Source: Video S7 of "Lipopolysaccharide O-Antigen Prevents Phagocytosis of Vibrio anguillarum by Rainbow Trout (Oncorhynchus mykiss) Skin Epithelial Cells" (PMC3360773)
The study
The authors collect motile skin epithelial cells that migrate off rainbow trout (Oncorhynchus mykiss) scales, add strains of the fish pathogen Vibrio anguillarum, and film the encounters to ask what bacterial surface sugars do in them.

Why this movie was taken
It is the sugar-pretreatment test. Epithelial cells were held in 1 mM mannose for 20 min, washed three times, then given the Δwzt mutant (in-frame deletion of a gene for a predicted O-antigen polysaccharide transporter component) at 10^5 bacteria per ml. Other videos show untreated cells with this and other strains. Single greyscale panel, no fluorescent marker described; 60× oil objective, with deconvolution. The glass was coated with poly-L-lysine, which makes it sticky for bacteria. The paper describes these cells as having a canoe-shaped lamellipodium at the leading edge and the cell body at the back. Recordings were made for 20 min at 30 frames per second; how this clip maps to real time is not stated. No clock or scale bar; caption text is burned in at the bottom.

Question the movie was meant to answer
How do mannose-pretreated epithelial cells and Δwzt bacteria behave when they meet?

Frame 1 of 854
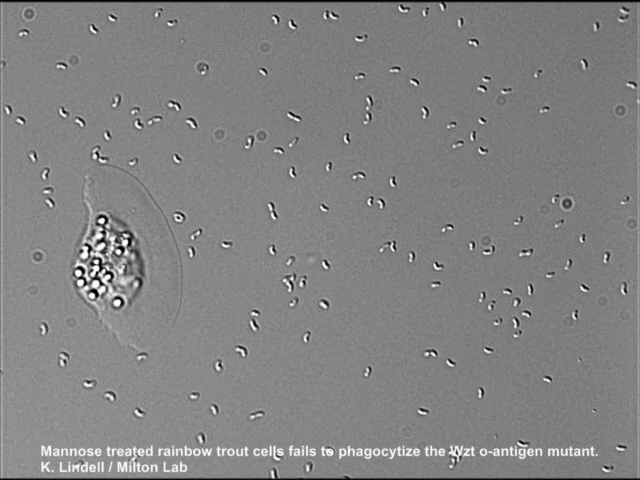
A fish skin keratocyte, the motile epithelial cell that closes scale wounds, is sharing sticky glass with the Δwzt mutant of *Vibrio anguillarum*. In keratocytes generally, actin polymerises just behind the front membrane and pushes a thin lamellipodium forward, while adhesions and myosin contraction bring the cell body along behind. Such a cell sweeps the surface as it crawls, so bacteria in its path can be bound by surface receptors and perhaps internalised. Loss of the predicted O-antigen transporter should alter the sugars the mutant displays. Mannose pretreatment asks whether a mannose-sensitive receptor on the fish cell recognises them; the sugar may occupy that receptor, or trigger its removal from the surface, before the bacteria arrive.

The cell is already polarised for crawling: its broad, smooth, nearly organelle-free lamellipodium faces most of the bacteria, and its thick body sits at the rear, packed with round refractile vesicles or droplets whose contents cannot be identified here. The curved rods are scattered mostly singly or in pairs, many probably held by the poly-L-lysine. A few lie close to one lamellipodial tip and just ahead of the front, but none is clearly on the lamellipodium. The caption's "fails to phagocytize" is the authors' conclusion, which the coming contacts must test.

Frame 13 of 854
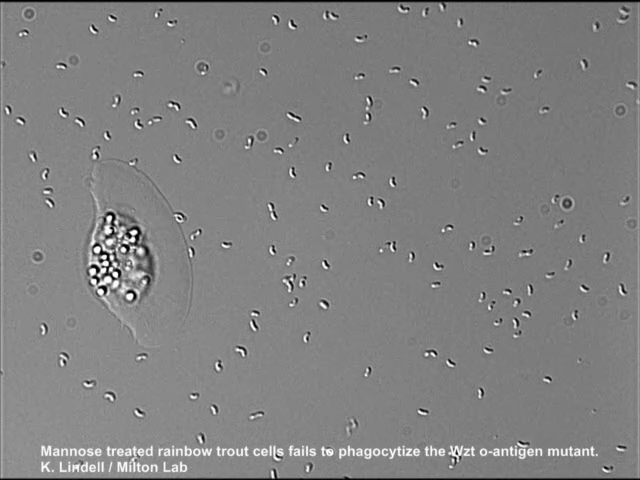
The keratocyte has crawled into its first bacteria, and so far contact has led to nothing more than touching. Its lamellipodium advances steadily with the arc of its front kept, while the vesicle-filled body and rear margin move forward by a similar distance. Protrusion at the front and retraction at the back are therefore balanced, presumably through actin assembly and myosin-driven contraction, so mannose pretreatment has not stopped this cell from crawling. The vesicles also shift a little relative to one another, consistent with a body that deforms or rolls as it is carried.

The membrane edge now meets two rods on the forward flank and another near one tip. These rods stay where they were on the glass while the cell comes to them, so they are probably held by the poly-L-lysine rather than swimming in. The edge shows no obvious cup or ruffle around them, and none has clearly moved onto the lamellipodium. One rod that lay at the tip is no longer distinct; detachment or overlap with the edge could explain that. It is too early to judge binding or uptake.

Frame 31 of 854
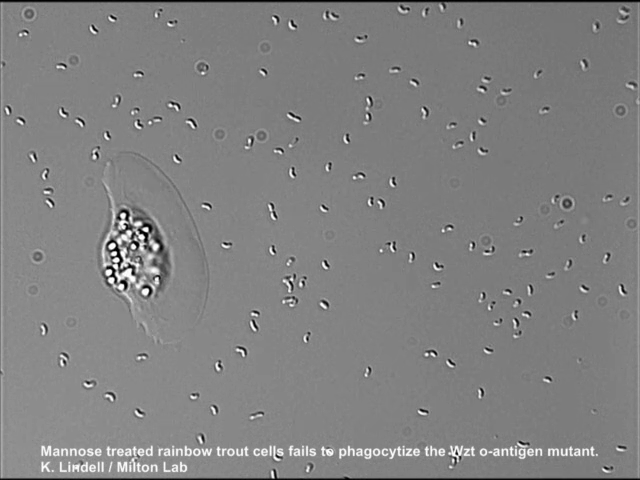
The keratocyte keeps crawling, and its front clears the rods it meets without visibly capturing any. The rods touching the membrane disappear from it one after another: those on the forward flank and near the tip go first, then another that the edge reaches briefly. None reappears on the lamellipodium, which is thin enough that a rod lying on or under it should still show, and none can be followed back to the body. They most likely detached and swam or drifted off. A new rod settles just ahead as the first ones leave, perhaps one of them, but its path was not captured.

So the poly-L-lysine probably holds some of these rods only weakly, and the advancing edge may dislodge them. The rod beside the rear-facing tip instead stays on the glass as the cell pulls away. Contact without retention would fit a blocked mannose-sensitive receptor, but this clip alone lacks the untreated comparison. The ragged trailing margin probably reflects adhesions releasing unevenly.

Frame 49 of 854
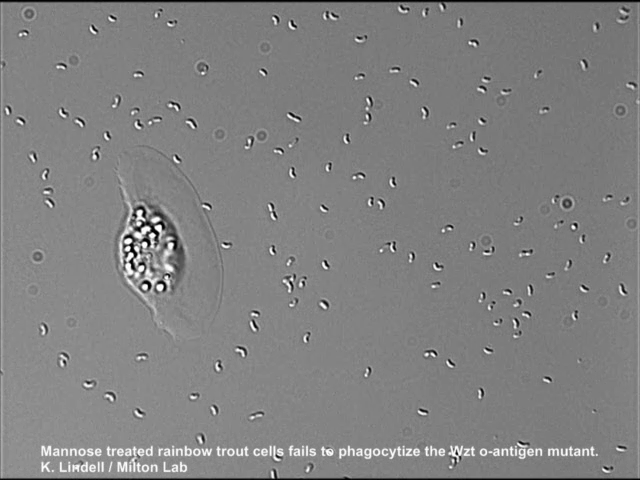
The keratocyte has crawled up to a second set of rods, giving a new test of capture, and so far it only touches them. The forward edge reaches two rods on one flank and then just meets a third nearer its middle. All three hold their positions on the glass until the membrane arrives, so the cell is closing the distance. The edge keeps its smooth arc, with no visible cup, ruffle or stall, so these first touches have not visibly redirected the actin machinery. Whether the rods bind or detach, as the earlier ones seemed to, is still open.

The body keeps pace, and its vesicles rearrange: two large ones at one end draw closer together, which fits the body rolling or deforming, as known in other keratocytes. The trailing tips pull in with small, uneven teeth, probably adhesions releasing. One rod leaves a cluster well ahead of the cell, so attachment to the glass can fail without cell contact.

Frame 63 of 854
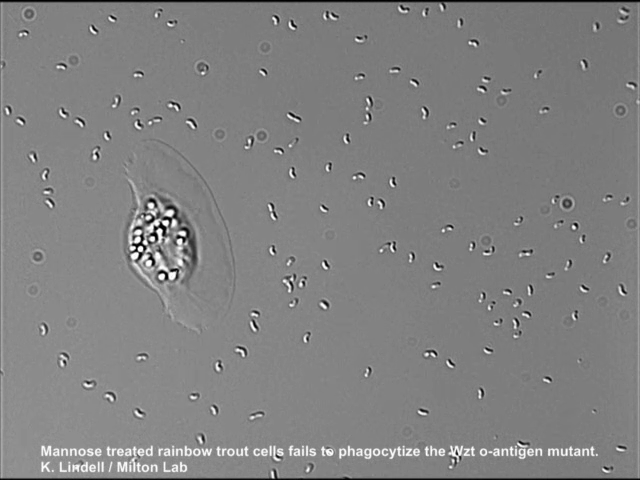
The keratocyte's second set of contacts ends like the first: all three rods leave the membrane and none is visibly taken in. The rod on the middle of the flank goes first, then the one nearer the tip. The third keeps its place on the glass as the edge advances into it, swings from pointing at the cell to lying along the membrane, and then it too is gone. That pivot suggests the advancing lamellipodium pushes on a rod anchored at one point until the hold fails, though brief weak binding to the membrane or the rod's own motility could also turn it. The lamellipodium stays clear behind the edge, with no cup or rod passing toward the body, so these rods were probably released into the medium.

The front keeps its arc and the body keeps pace, its vesicles still rearranging, so the lack of capture is not due to stalled crawling. Repeated loss after contact fits poor receptor binding, but does not show that mannose caused it.

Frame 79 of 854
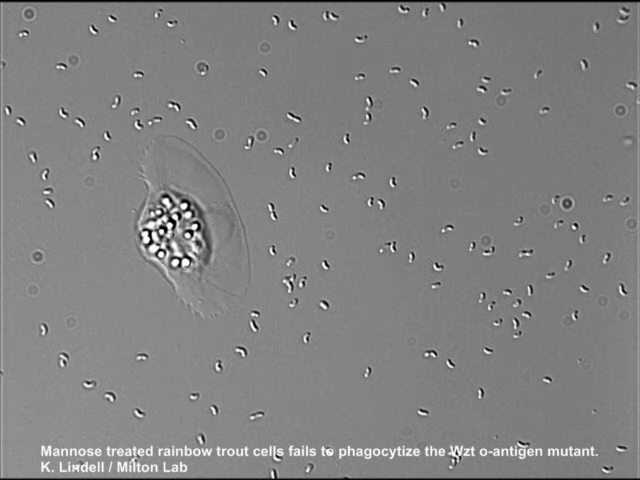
The keratocyte is crossing a gap with no rods, so capture is not tested here; the interval shows how the cell moves without bacteria at its front. The lamellipodium keeps advancing with its edge intact, and the wing of the cell that trails on one side draws in, leaving a finely toothed margin and shortening the cell from tip to tip. The body shortens along the same axis as its vesicles at that end move toward the rest. Myosin contraction at the rear probably drives both, although rolling of the body could also bring the vesicles closer.

Faint curved ridges now appear inside the lamellipodium, first behind the front and then reaching toward the body. They are probably folds or places where the sheet buckles or lifts from the glass as tension shifts. No rod is visible at them, so nothing suggests they are phagocytic cups. The next rods ahead remain untouched.

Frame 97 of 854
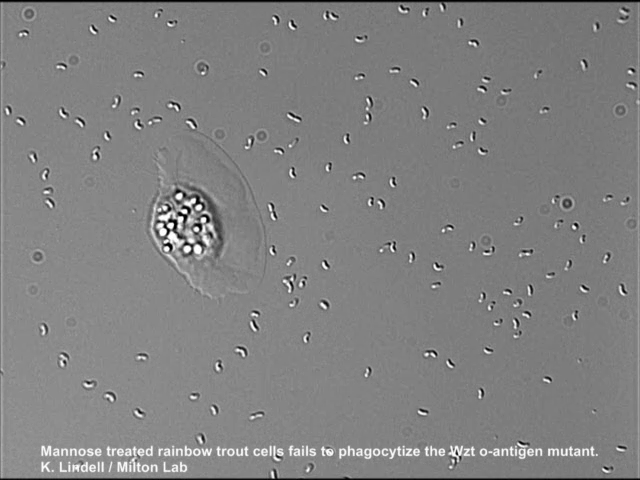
The keratocyte has almost closed the gap and now brings its front up to a third set of rods, so the next capture test is only beginning. A rod near the leading tip lies at or just outside the membrane, and others off the middle of the front are within a short distance. All have stayed in place on the glass while the cell came to them, and none is visibly bound or engulfed.

Crawling is still balanced, with front, body and rear advancing by similar amounts. The trailing wing keeps retracting while the opposite wing extends slightly, so the cell shortens and its path tilts toward the extending side, probably because adhesion and contraction differ between the two sides. The vesicles at the trailing end again move closer to the rest of the body.

The ridges in the lamellipodium shift toward a line following the front and then largely fade, leaving a smoother sheet. Such short-lived structures, with no rod at them, support passing folds under changing tension rather than phagocytic cups.

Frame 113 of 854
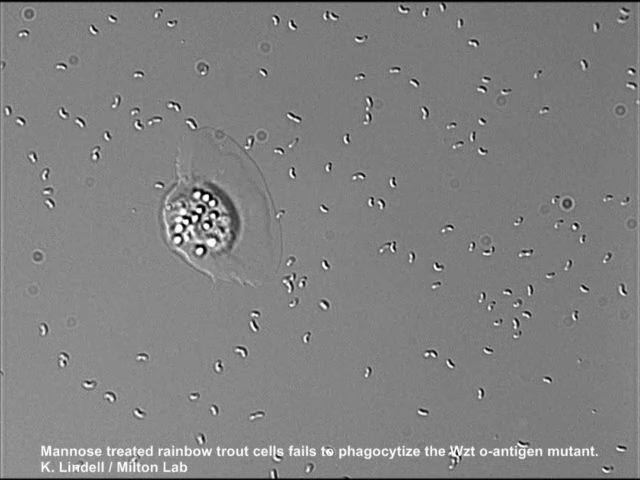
The keratocyte's third set of contacts is again producing release rather than uptake, although one rod is still at the membrane. The front reaches a single rod and a neighbouring pair at about the same time. The single rod is lost first, while the pair stays at its original spot on the glass as the edge presses into it. Then only one short rod remains there, turned to a new angle and displaced forward with the membrane. It is probably one of the pair, pushed or weakly tethered by the advancing edge; part of a rod tilted out of focus is another possibility. No cup forms, and no rod appears on the lamellipodium.

A rod also appears just behind the rear margin, on glass that was bare shortly before, so it probably settled from the medium rather than emerging from the cell.

Crawling continues, with vesicles rearranging and the trailing wing retracting unevenly. A faint ridge persists parallel to the front, so the earlier folds have not entirely faded.

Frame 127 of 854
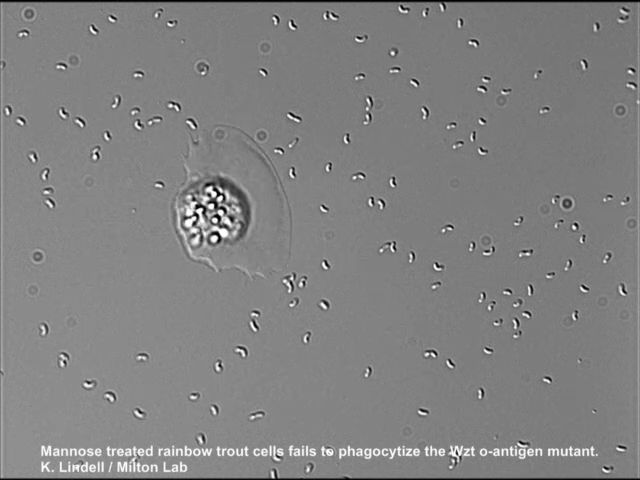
The keratocyte's third set of contacts now ends in release: three rods leave the membrane in turn, and none visibly enters the cell. The rod carried at mid-front goes first, soon after turning to lie along the edge, so its forward displacement was at most a brief push or weak tether. A rod on the leading flank stays put until the edge reaches it, then disappears; one near the trailing wing goes last, fading at the membrane. No rod can be followed across the lamellipodium to the body, so detachment remains the likeliest fate. The cluster beside that wing stays on the glass as the next test.

A ridge sharpens just behind the leading flank, near one lost rod, but it runs along the front and encloses nothing, fitting a fold better than a phagocytic cup.

Crawling continues. The rear margin retracts into sharper teeth, probably lagging adhesions, and a rear vesicle loses contrast, consistent with the body rolling it out of focus.

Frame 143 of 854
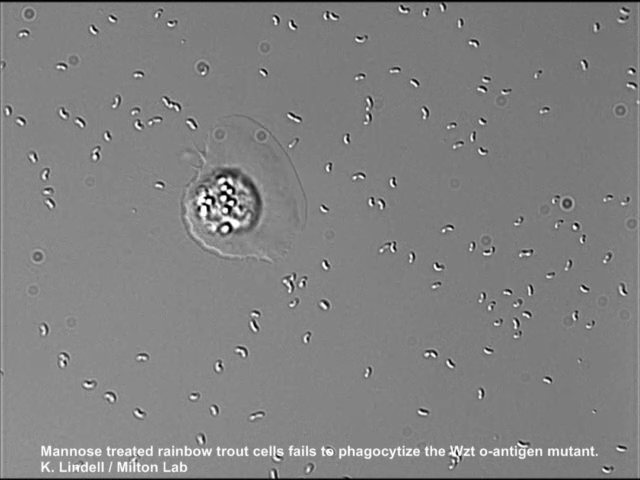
The keratocyte meets and loses a fourth set of rods, again without visible uptake. Two rods off the leading flank stay fixed on the glass until the membrane reaches them, and both remain at the edge briefly. The one nearer mid-front goes first and its neighbour soon after, with no cup and no rod moving inward over the lamellipodium. Contact thus lasts only a short time, as expected if receptors fail to hold the bacteria, although weak attachment to the glass could also explain the loss.

The cluster beside the trailing wing is not the next test I predicted: that wing retracts away, its teeth shrinking into a smoother margin, and the rods stay put. On the opposite wing the membrane draws into thin spikes, probably retraction fibres at slow-releasing adhesions. A rod appears briefly near them and then only a blur remains, probably a bacterium moving through the medium. The ridge behind the front fades and leaves no rod, further supporting a passing fold.

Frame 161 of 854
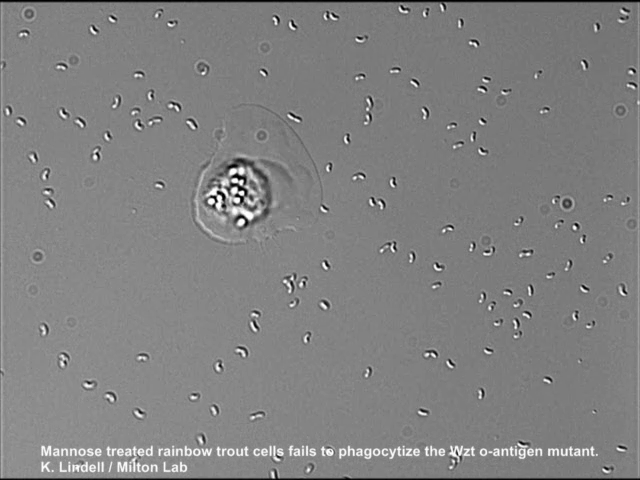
The keratocyte loses another rod on contact and is just reaching the next, still without visible uptake. The rod on the leading flank stays fixed until the membrane meets it, then disappears at once; none can be followed inward. A second rod, near the trailing end of the front, now touches the edge, unmoved on the glass, so its fate is open.

The striking change is inside the cell: a broad, rounded ridge appears abruptly in front of the body, arching well into the lamellipodium, then becomes angular and fades back into fainter folds. Its speed and size suggest sudden buckling of the sheet under tension, or a bleb-like bulge of fluid from the body. It lies well behind the lost rod and encloses none, so it is unlikely to be a phagocytic cup.

Meanwhile the trailing wing draws in, leaving fine spikes that are probably retraction fibres, and the spikes on the opposite wing withdraw. Uneven release of adhesions could have shifted the tension that produced the fold, but the frames cannot show cause.

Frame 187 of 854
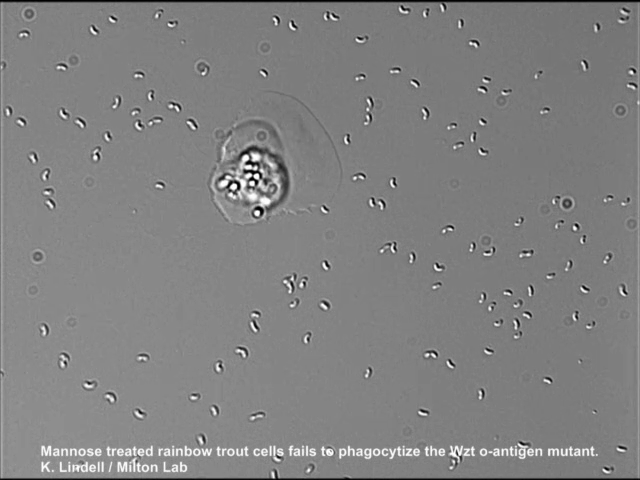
The keratocyte loses two more rods at its front without visible uptake, while the rod at the trailing end of the front survives contact. On the leading flank a long rod, possibly two end to end, stays fixed as the membrane reaches and slightly overlaps it, then vanishes at about the same time as a rod nearer mid-front. Neither reappears over the thin lamellipodium. The surviving rod keeps its place on the glass as the trailing wing shortens beside it, so contact does not always dislodge bacteria, and this one is probably held more firmly by the poly-L-lysine.

The previous ridge fades, then a new dome-shaped one appears abruptly, spreading from the body toward the opposite wing and meeting the rear margin. It could be buckling or a fluid-driven bulge; the small ring inside it is fixed in the field, not an engulfed rod. Vesicles at the trailing end of the body and near the rear change contrast, fitting a body that rolls or deforms as it shifts focus.

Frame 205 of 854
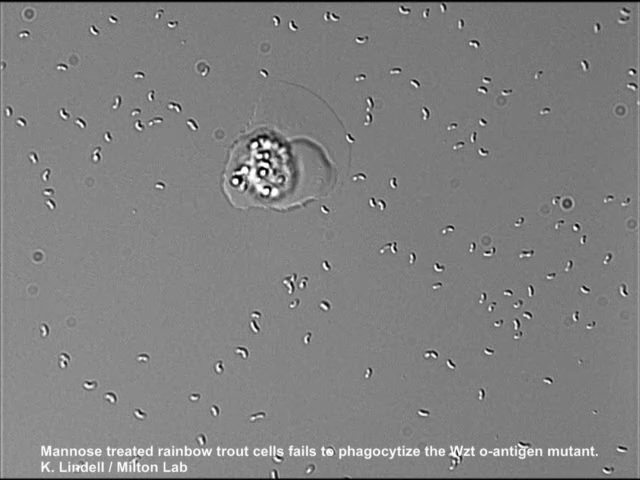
The keratocyte's body probably shifts fluid from one flank to the other. The dome on the opposite wing shrinks back against the body, while a new one appears abruptly from the body's side near the trailing end of the front. It expands more gradually until it nearly meets the leading edge. One side swelling as the other subsides favours a pressure-driven, bleb-like bulge over simple buckling, perhaps as cortical contraction squeezes cytoplasm into a weaker region, although uneven tension remains possible. No rod is enclosed, so the dome is not a phagocytic cup. The toothed rear margin beneath it becomes smoother, and the vesicle lying apart at the rear moves back among the others, as expected if the body rolls or contracts.

Meanwhile the membrane reaches a rod at mid-front, which stays at the edge, barely moved, with no cup; its fate is open. The rod at the trailing end is left behind on the glass as the cell pulls past, supporting firm anchorage and confirming contact without uptake.

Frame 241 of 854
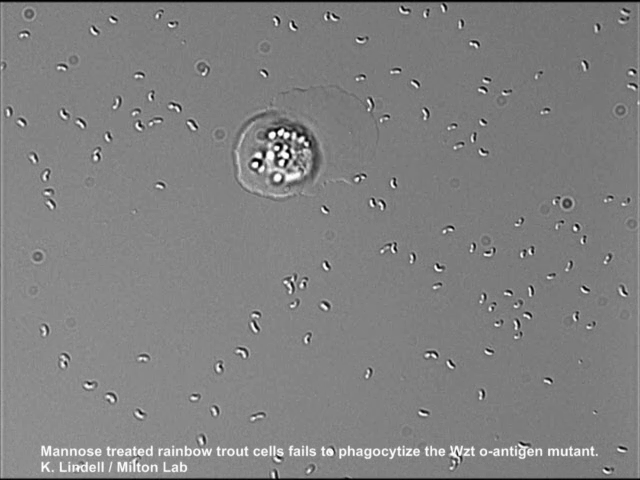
The keratocyte's pressure probably shifts sides again. The dome toward the trailing end of the front shrinks into the body, while the rear margin swells into a smooth, thick rim that then spreads around to the opposite wing, replacing its toothed edge. One bulge emptying as another fills again favours flow of cytoplasm under contraction, although rear adhesions letting go could also round up the membrane. The body becomes rounder and its vesicles spread out.

The lamellipodium still advances, but the body now moves at about half its earlier pace. The leading flank barely gains ground and turns wavy where no rods touch it, so protrusion there is probably failing locally, and the cell's path tilts.

The mid-front rod gives the clearest sign yet of release. It leaves the membrane early, a blurred rod then lies out of focus ahead of the edge, and one settles on the glass beside two standing rods. This is probably the same bacterium, although its path has gaps. The edge then reaches that group: the nearest rod is lost, while another and the newcomer now sit at the membrane. Two joined rods at the trailing corner of the front pivot when touched but keep their place. No cup forms, and none visibly enters.

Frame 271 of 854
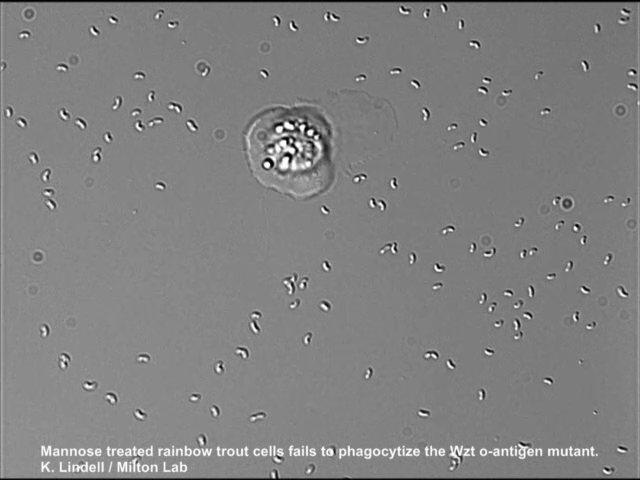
The keratocyte's body is now blebbing around much of its periphery while its lamellipodium narrows, so contraction and internal pressure are probably gaining over flat, adhesive spreading. A dome bursts out abruptly beside the body on the opposite-wing side, then slowly subsides. The rear rim becomes lobed, and a new dome fills toward the trailing end of the front. Fast swelling and slower shrinkage fit blebs, in which membrane leaves the cortex and is drawn back as actin reassembles, though neither step is visible here.

The lamellipodium still gains ground, but its sides draw in and it becomes a smaller, fainter fan; its adhesions there are probably letting go. A thin strand beside the rod at the trailing corner briefly outlasts the retreating margin, probably a retraction fibre.

That rod stays on the glass. The two at mid-front vanish early with no cup and none seen inside, although the thickened, lobed body would now hide a rod more easily.

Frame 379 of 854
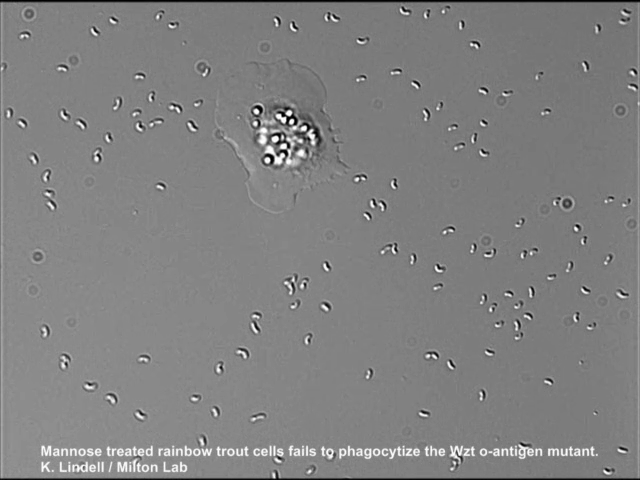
The keratocyte has lost its original front and is rebuilding protrusion elsewhere, so its polarity has broken down. The old lamellipodium shrinks to ragged strands and then disappears, leaving spikes that are probably retraction fibres. Meanwhile thin sheets spread from the former rear, the opposite wing and the trailing end of the front, partly where blebs had bulged. Actin assembly has probably resumed there as the blebs flattened. Blebbing has not stopped, however: bulges swell in turn at the opposite wing, and a larger one then sweeps around the former front before subsiding into a toothed margin. The body wanders but makes little net progress, as expected when several sheets pull in competing directions. So the narrowing I described earlier led to collapse and respreading, with no sign that the cell is dying.

The new edges are also tested. The sheet at the trailing end reaches the rod that the cell had earlier touched and left behind. That rod leaves just as another appears a short way ahead, beside a neighbouring pair, so it was probably dislodged and caught again by the glass. A second rod vanishes at the opposite wing, and one appears on nearby glass, perhaps by the same route. The joined rods at the old trailing corner stay put. No cup forms, and the flattened sheets show no rods.

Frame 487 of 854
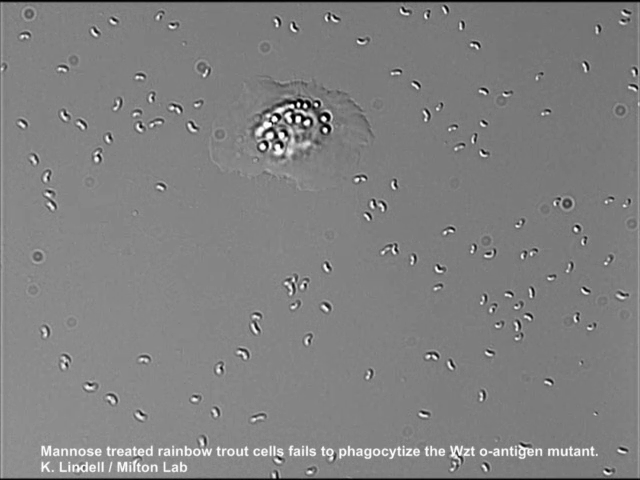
The keratocyte is still trying out fronts rather than settling on one, so polarity is not yet restored. The spiked margin left by the old front soon fills with a smooth sheet, part of it suddenly thick-rimmed, while the far side pulls back into teeth. An arch with a thick rim then appears abruptly beside the body on that far side, spreads outward and turns ragged in its turn, and the spiny margin between the two spreads into a thin apron. Each stretch of edge thus alternates between protrusion and retraction. The sudden thick-rimmed starts resemble smaller versions of the earlier blebs, so pressure probably still opens some sheets before actin assembly and adhesion flatten them. The body barely travels but elongates toward the opposing sheets, as if pulled both ways, and its vesicles rearrange; one slips out beside the cluster and is drawn back.

The advancing sheet reaches one rod, which stays at the edge for a while and is then lost, with no cup and no rod inside the thin sheet. The joined rods beside the old front's spikes stay put. Another rod leaves the glass far from the cell, so some loss needs no contact.

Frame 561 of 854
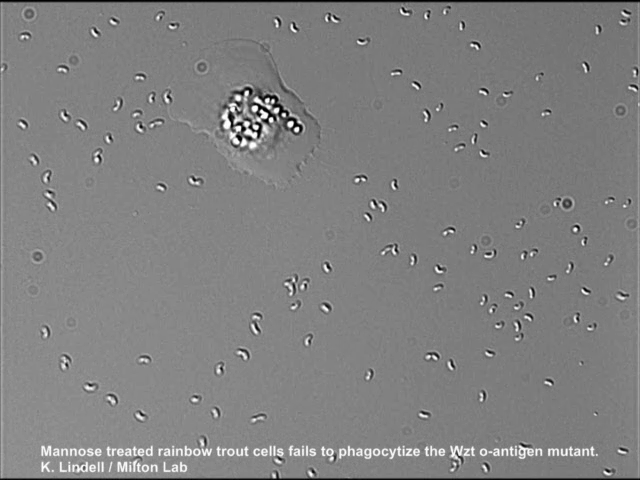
The keratocyte is regaining polarity: one sheet now leads, and the cell crawls again, though more slowly than at first and not yet in its earlier symmetric form. The smooth sheet facing the nearby rods broadens into a clear fan, while the opposite, ragged side draws in, its flank forming a smooth, thick rim before thinning and its corner leaving fine retraction fibres. Actin assembly has probably become concentrated at one edge and myosin contraction at the other. The body now follows the fan and rounds up, trailing a short string of vesicles, as expected when it is pulled from a stretched state.

The new front is another capture test. The nearest rods vanish early as it advances; one leaves the edge just as a neighbouring pair ahead gains a rod, probably the same bacterium resettled. Another is lost later when the sheet reaches it. The enlarged group then gives way to one rod, which shifts to the fan's corner. As that group shrinks, a blurred streak passes over bare glass beside the cell and a rod settles there, so it arrived through the medium and may be one just released. No cup forms, and no rod shows inside the thin sheet, so restored crawling has not brought visible uptake.

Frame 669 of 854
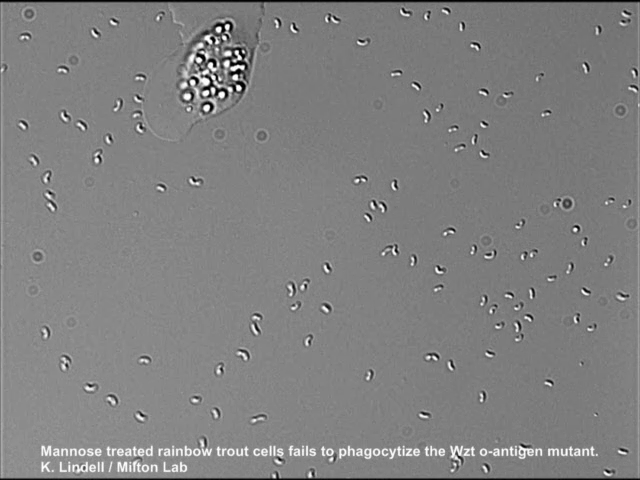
The keratocyte's recovery of one dominant front proves incomplete: a second sheet grows from its former rear flank. The first fan carries the cell forward until its edge leaves the field. Behind it, the toothed rear contracts and smooths, then a rounded sheet spreads sideways toward the nearby rods, while the opposite flank tightens into a smooth, thick margin. Actin assembly has probably restarted on one side while actomyosin tension straightens the other. The body first gathers in its stray vesicles, then lengthens between the two sheets, as if pulled by both.

The rod at the first fan's corner vanishes early, and two more go as its flank passes. Later the new sheet reaches other rods: a long one is overlapped by the membrane and then lost. Another blurs at the edge, then lies reoriented on the glass clear of the membrane, before the edge catches up with it again. That looks like a brief lift and resettling rather than capture. No cup or internal rod is visible, but contacts beyond the field cannot be judged.

